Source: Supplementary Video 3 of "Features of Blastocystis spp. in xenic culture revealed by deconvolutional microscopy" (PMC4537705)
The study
The authors grow Blastocystis, a single-celled gut parasite, from stool of irritable bowel syndrome patients and of healthy pigs, together with the accompanying gut microbes (xenic culture, Jones medium with horse serum). They film the organisms on sealed slides at 37 °C with a deconvolution microscope to describe their forms and behaviour.

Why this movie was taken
It is one of several long time-lapse recordings of single organisms. It shows one partially ruptured Blastocystis organism of subtype 3, either a vacuolated or a granular form (the authors do not say which). Single greyscale panel, apparently transmitted (polarised) light with a relief-like look; no fluorescent marker is evident. The paper states one image every 15 min over 24 h, but the file has 193 frames, more than that would give, so the real time per frame is unsure. No clock is printed. The scale bar reads 200 with no unit and should not be relied on for size.

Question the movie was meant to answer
What can be seen at the surface of the organism, and does it change over time?

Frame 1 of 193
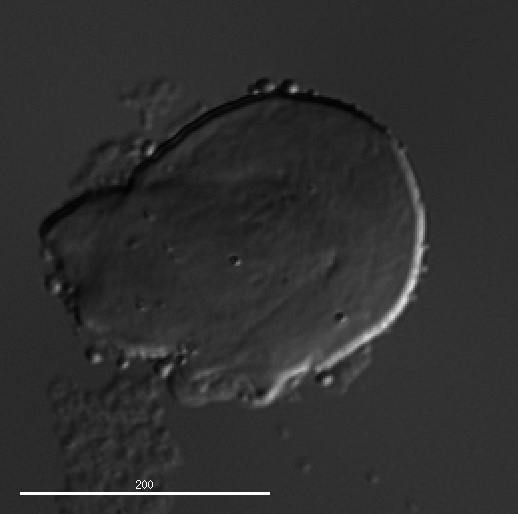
This is a single Blastocystis, an anaerobic stramenopile gut parasite, growing among bacteria from its host. In vacuolated or granular forms, a large central vacuole normally pushes the cytoplasm, with its nuclei and mitochondrion-related organelles, into a thin peripheral layer. The cell has no rigid wall. Its boundary is a plasma membrane, often covered by a carbohydrate-rich coat that can bind bacteria, and nutrients and secretions must cross it. The recording asks what structures this surface carries, and whether they persist or change.

The cell is already damaged: its boundary is smooth and rounded on one side, but on the opposite side it is indented, interrupted and ragged, with a soft bulge that is probably escaping contents or loosened coat. It has nevertheless not collapsed, so the remaining envelope still holds its shape. Small round bodies, probably bacteria or vesicles, cling to the margin, and the granular mats outside could be bacteria or leaked material.

Several small round spots dot the cell face, two of them distinct. They could be surface pores, granules or attached particles. Their shading runs the same way as that of the attached bodies, which slightly favours dense particles over medium-filled pits, though focus could alter this. One frame cannot show whether any of them opens or closes, or whether the cell is still alive.

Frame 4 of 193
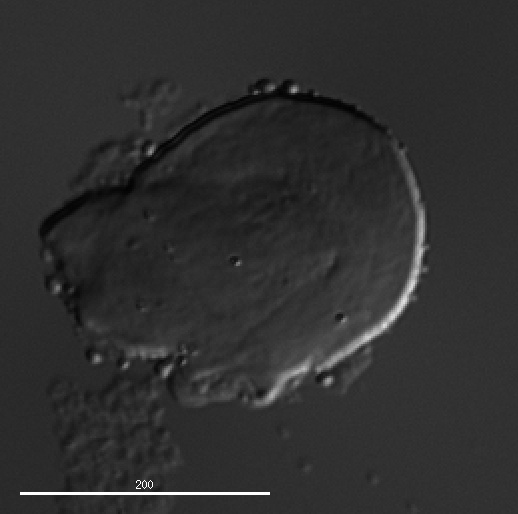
The damaged cell is holding steady: its outline, the gaps in its envelope and the soft bulge on the ragged side all look the same as before, and no new material is seen leaving. The rupture is therefore not spreading visibly at this stage. Probably any pressure difference across the envelope has already been relieved, or the remaining contents are too gel-like to flow out. A cell that had resealed its membrane could look equally quiet, so this does not show whether it is alive.

The bodies on the margin keep their places instead of jittering or drifting, which suggests that they are stuck to the coat or membrane. The two distinct spots on the cell face also stay put, without widening or closing. They are thus stable over this short interval, as either fixed pores or anchored granules would be; slight differences in the sharpness of the fainter spots are within focus flicker.

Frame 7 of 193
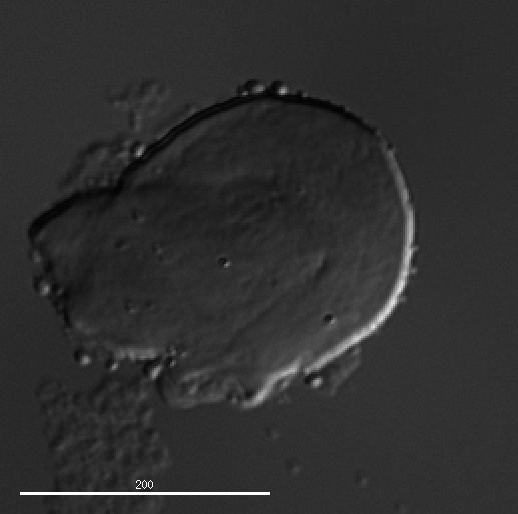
The cell still shows no change of its own. It shifts sideways together with the mats and the separate specks outside, so this is drift of the whole field, not crawling. Its notch, envelope gaps and soft bulge keep the same shape, so the rupture is neither widening nor visibly resealing, and the remaining envelope is not shrinking around lost contents.

The two distinct spots and the faint ridges on the cell face keep their spacing from the margin. This argues against streaming of the cytoplasm that holds them, and neither spot opens or closes. Fixed pores and anchored granules both remain possible.

One earlier inference needs softening: specks lying well away from the cell are also nearly still, so the stillness of the marginal bodies does not by itself show binding to the coat. Some may simply rest on the glass or sit in gel-like debris.

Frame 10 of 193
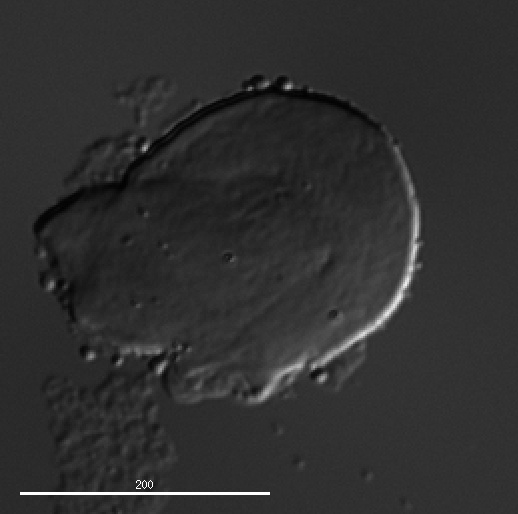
The damaged cell remains structurally quiet. It drifts back together with the mats and the separate specks, and its notch, envelope gaps and soft bulge keep their shapes. No fresh material emerges, so the remaining envelope and contents are still mechanically stable, and nothing here shows active repair or movement.

Both distinct spots on the cell face do change, and they change together. The highlight along one side of each falls to roughly half, leaving the spot near the intact margin as a plainer dark point and the central one with only a weak bright edge. Neither moves or clearly widens. The fading comes as the whole field slides back, so a small shift in focus or tilt probably explains it better than two distant pores acting in step.

It does weaken my earlier use of shading to favour dense particles: a shallow pit, a surface pore or a granule slightly out of focus could all look like this. A real pore cycle should show a repeated change in width or depth while neighbouring structures stay equally sharp.

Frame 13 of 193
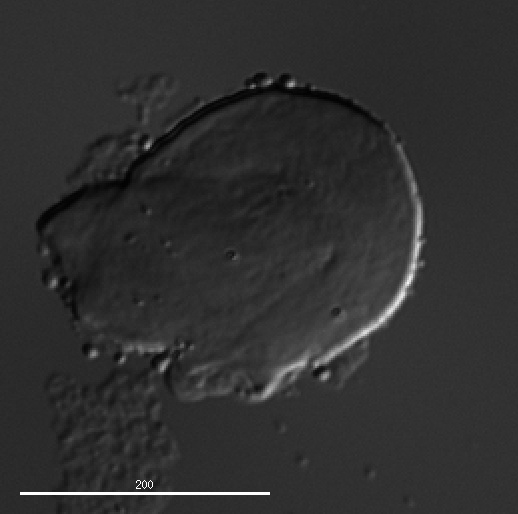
The cell remains structurally stable, with no visible repair, swelling or further loss of contents. The notch, envelope gaps and soft bulge keep their form while the cell, mats and separate specks drift together, so the drift again gives no evidence of motility. The lip of envelope beside the gap neither curls back nor closes over it, which suggests that this torn edge is under little tension, although slow resealing below this resolution cannot be excluded.

The spot near the intact margin stays plain and dark, without regaining its highlight, while the central spot keeps a bright edge. Their different appearance therefore persists beyond a single frame. The two probably lie at different depths or on differently sloping parts of the surface, but they could also be different structures, such as a pit and a granule. Neither widens, narrows or moves relative to its surroundings, so there is still no sign of a pore opening or closing.

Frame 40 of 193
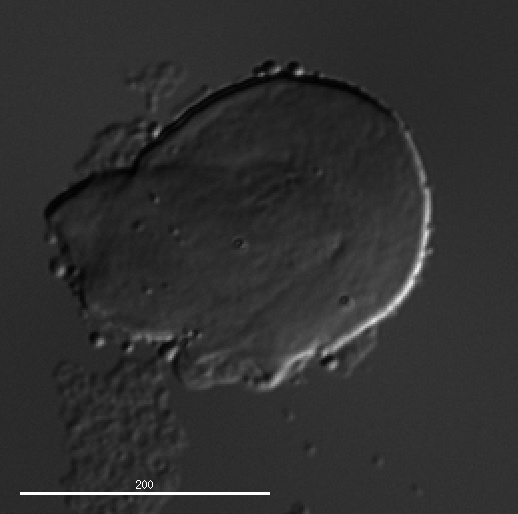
The two distinct spots now show that they change together and more than once. They become compact dark points with a bright edge at frames 18 to 21 and again at 31 to 33, and each time relax to rings around a paler centre, as at frame 40. They do not move relative to the cell. The earlier difference between them does not last, so they are probably the same kind of structure.

Surface pores closing and reopening together could produce such cycles, but so could granules or fixed pits passing through focus. Focus is the much simpler reading. Both compact phases come as the whole field slides sideways, and in the same frames the other small spots, the attached bodies, the mats and even the specks outside the cell lose contrast, while one faint spot beside the central one sharpens. Structures outside the cell should not respond to its pores.

The cell itself shows no visible swelling, shrinkage or resealing: its notch, envelope gaps and soft bulge keep their shape. The stable bulge supports contents or coat that hold together like a gel, but does not show that the cell is alive.

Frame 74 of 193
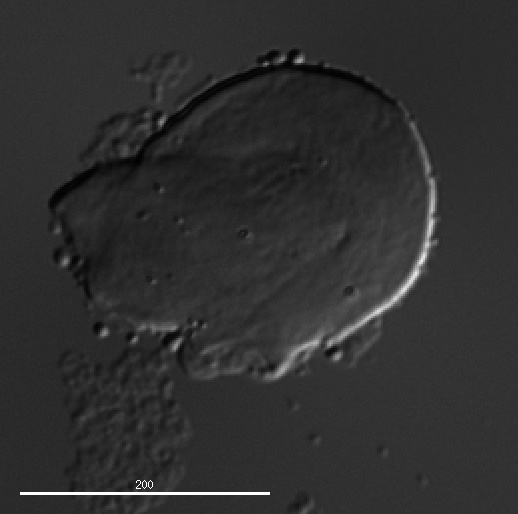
The two distinct spots on the cell face go through three more brief, reversible cycles. They are compact dark points with a bright edge at frames 43 to 45, 53 to 55 and 64 to 66, and rings around a paler centre in between and at frame 74. Neither moves relative to the faint ridges or the margin, so the structures are anchored and have not been replaced.

This repetition matters because the study's authors report surface pores that open and close cyclically, possibly admitting nutrients, and such a rhythm is what they would look for. But every compact phase again coincides with a sideways shift of the whole field, and the other face spots, the mats and the outside specks lose contrast in the same frames, while the faint neighbouring spot sharpens. A recurring disturbance of stage or focus therefore explains the rhythm better than two distant pores acting in step.

The notch, gaps and bulge are unchanged, with no visible resealing or leakage. A slow change does occur at the surface: two round bodies on the upper margin move closer, their spacing falling by about a sixth. They are therefore not rigidly fixed, and could be sliding on a soft coat or shifting on the glass.

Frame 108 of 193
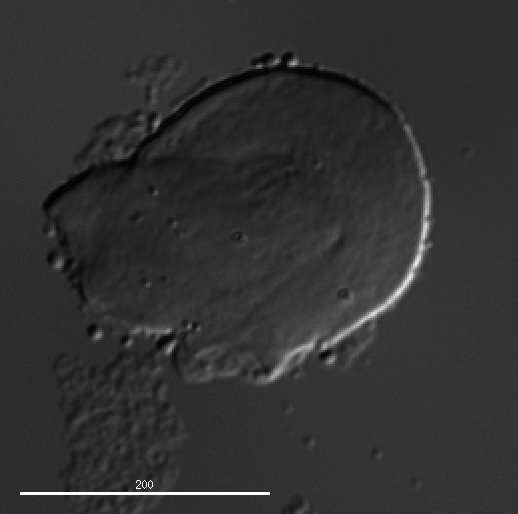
The same two anchored spots are compact twice more, at frames 76 to 79 and 94 to 97, and rings in between and from 99 through 108. Both turns are abrupt: the spots are rings at frame 93, compact at 94, and ringed again by 99. A pore cycle could include such quick switches and a longer open phase, perhaps to exchange material with the medium, but no flow through either spot is visible.

Shared focus still explains the switches more simply. The field slides sideways at both times, and the other small face spots, the mats and the outside specks dim together while the faint spot below the central one becomes clearer. Rapid change in two distant pores would also need some signal or tension change across the cell, and this damaged cell shows no accompanying change of shape. Recurrence is therefore supported, but pore opening is not established.

The notch, gaps and bulge remain as before. Loose particles, probably bacteria or debris, appear beside the cell for only a frame or so, at 81, 82 and 108, so the fluid is not immobile. That makes the bodies that stay on the margin through all this more likely to be held there.

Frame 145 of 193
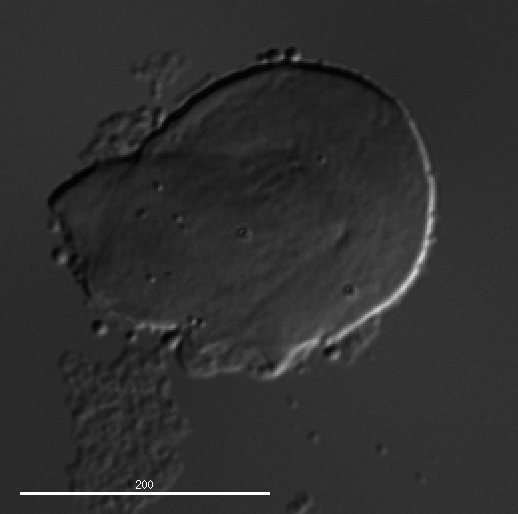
The ruptured cell keeps its overall structure, and the two distinct spots remain anchored in its surface or the layer just beneath. They turn compact with a bright edge at frames 109 to 112, directly after their ring phase, and then only weakly around 126 to 127 and 137 to 138, returning to rings each time and through 145. The later changes are the weakest so far. They could be partial narrowing of pores, but each again comes with a sideways shift of the field, a loss of contrast in mats and outside specks, and a sharper faint spot below the central one. Focus remains the simpler cause; a slow drift of the mean focal plane would also make the compact phase less complete. No material is seen passing through either spot.

The granular mats offer another clue: up to here they neither spread nor noticeably rearrange, and the bodies on the margin do not visibly multiply. Actively growing bacteria at 37 °C would probably do so over many hours, so the mats may be leaked or coat material, or bacteria that are dormant or dead; the uncertain frame interval limits this. The notch, gaps and bulge are unchanged, with no resealing or further breakdown.

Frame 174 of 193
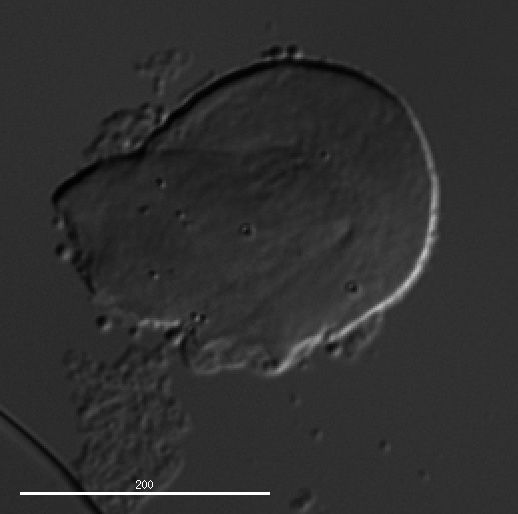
The surroundings of the ruptured cell change most here. A broad, smooth curved boundary enters beside the large mat at frame 152, reaches furthest by 153 to 160, then withdraws quickly between 161 and 165 and slowly through 174. It is probably a gas bubble or the edge of the medium. Its fast retreat comes as the whole field shifts, so a common outside cause such as a temperature change is a reasonable guess.

The mat responds slightly: its sides draw together by a small amount and its texture alters, while the outside specks stay as sharp as before. It is therefore a deformable aggregate, although the change began a little before the boundary was in view. Loose particles lie beside the cell for single frames at 149, 154 and 155, so the fluid still carries bacteria or debris.

The cell shows no swelling, shrinkage, resealing or new leakage. The bright rim and the bodies attached to it do lose contrast, the bodies by about a fifth, without the rim moving. They may be losing refractive material, though an optical cause is possible. The two spots turn weakly compact at 149 to 151 and 162 to 164 and are rings otherwise. The fainter face spots and the outside specks dim at those same moments, so fixed pits or granules passing through focus remain the simpler reading.

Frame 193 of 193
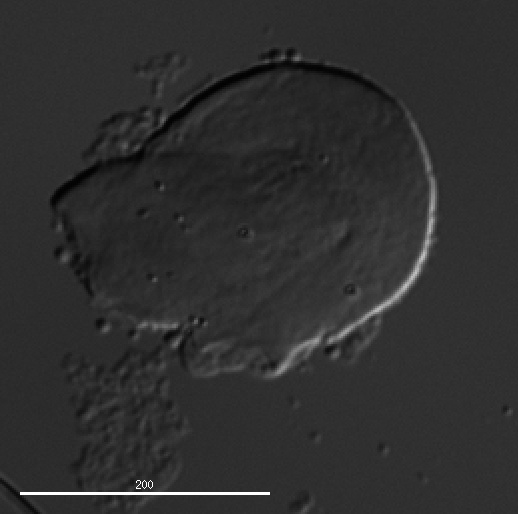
The ruptured cell ends the recording with its outline unchanged, while its surroundings shift. The curved boundary beside the large mat withdraws in a second burst, mostly by frame 181, and is nearly still from about 185. It drags neither mat nor cell with it, which favours a gas bubble or the edge of the medium over another cell's margin. As in its earlier retreat, the burst starts during a shift of the whole field. The mat does not spring back to its former texture when the boundary leaves, so its slight rearrangement is lasting. A new speck appears beyond the intact margin at frame 175 and stays put, probably a bacterium or debris that settled there, and an elongated streak crosses near the cell in frame 186 alone, probably a moving bacterium or loose debris.

The two distinct spots turn slightly more compact once more, at frames 176 to 179, together with the field shift, and are rings from 180 to the end. If they are pores, there is still no visible flow through them. Over the movie, the cell surface carries anchored structures whose appearance changes reversibly, but each change comes with a shift of the field and a change in contrast outside the cell, so focus is the better explanation. The notch, gaps and bulge show neither resealing nor further breakdown, so whether the cell is alive remains unknown.

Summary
This Blastocystis is a ruptured cell whose remaining envelope and contents hold together like a soft, anchored gel. In this parasite a thin membrane, often with a carbohydrate coat (PMC6115916), separates a peripheral cytoplasm from the medium and must carry all exchange. Here the notch, the gaps and the soft bulge keep their shape from frame 1 to 193, and the intact margin stays in place to within about 1% of the cell's length, with no visible resealing, swelling or new leakage. Repeated shifts carry the cell along with the mats and outside specks, so they are field drift.

The main change is in two spots on the cell face. About every 10 to 18 frames they turn together from rings to compact points with a bright edge and back: 14 times in all, for example at frames 18–21, 43–45, 76–79, 94–97, 109–112 and 162–164, and more weakly late in the movie. Every time, the field shifts and structures outside the cell lose contrast. Slower changes are real too: two bodies on the upper margin draw closer, and the rim and its attached bodies dim late. A curved boundary, probably a bubble or the medium's edge, enters at 152 and withdraws in two bursts (161–165 and 176–182), while the large mat rearranges slightly. The frame interval is uncertain, and viability is unknown.

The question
The movie answers this partly. The surface, or the layer just beneath it, carries small anchored spots, faint ridges and attached round bodies, beside an interrupted, ragged margin. Nearly all persist in place; the exception is the pair of bodies that draws together. The two distinct spots cycle between rings and compact points, and the authors report pores that open and close. However, the spots switch in step with each other and with shifts of the whole field, and in the same frames the other face spots, the mats and specks well outside the cell lose contrast. Pore activity would not do that, so fixed pits or granules passing through focus are the better explanation. A smaller pore change beneath this cannot be excluded. Nothing visibly passes through the spots, so pore opening is not established.

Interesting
1. The torn cell neither collapses nor empties. A cross-linked cortex, a gel-like vacuole filling or a resealed membrane could explain this. I am confident of the stability but not of the cause. A membrane-impermeant dye would test sealing and viability; micropipette indentation would test stiffness.

2. From about frame 100 the bright rim of the intact margin dims by roughly a quarter and the attached bodies by a third or more, while the outside specks lose less and the margin neither moves nor clearly thins. The cell could be losing height or refractive contents, and the bodies could be degrading. Simple focus drift toward the ring state does not fit, because the bodies are brighter in that state during the short cycles, but another optical change is possible. My confidence in a biological change is moderate to low. Repeated z-stacks with fixed beads as focus references would separate these, and would test the pores too.

3. The granular mats do not spread, but after about frame 130 the large one contracts by about 2% and changes texture, and it does not recover when the boundary withdraws. They could be leaked or coat material, or bacteria that are dormant or dead. I am fairly sure of the lack of spread and of the late rearrangement, but unsure of their identity and of whether the boundary caused the change. DNA and viability stains, with a carbohydrate-binding lectin, would distinguish these.

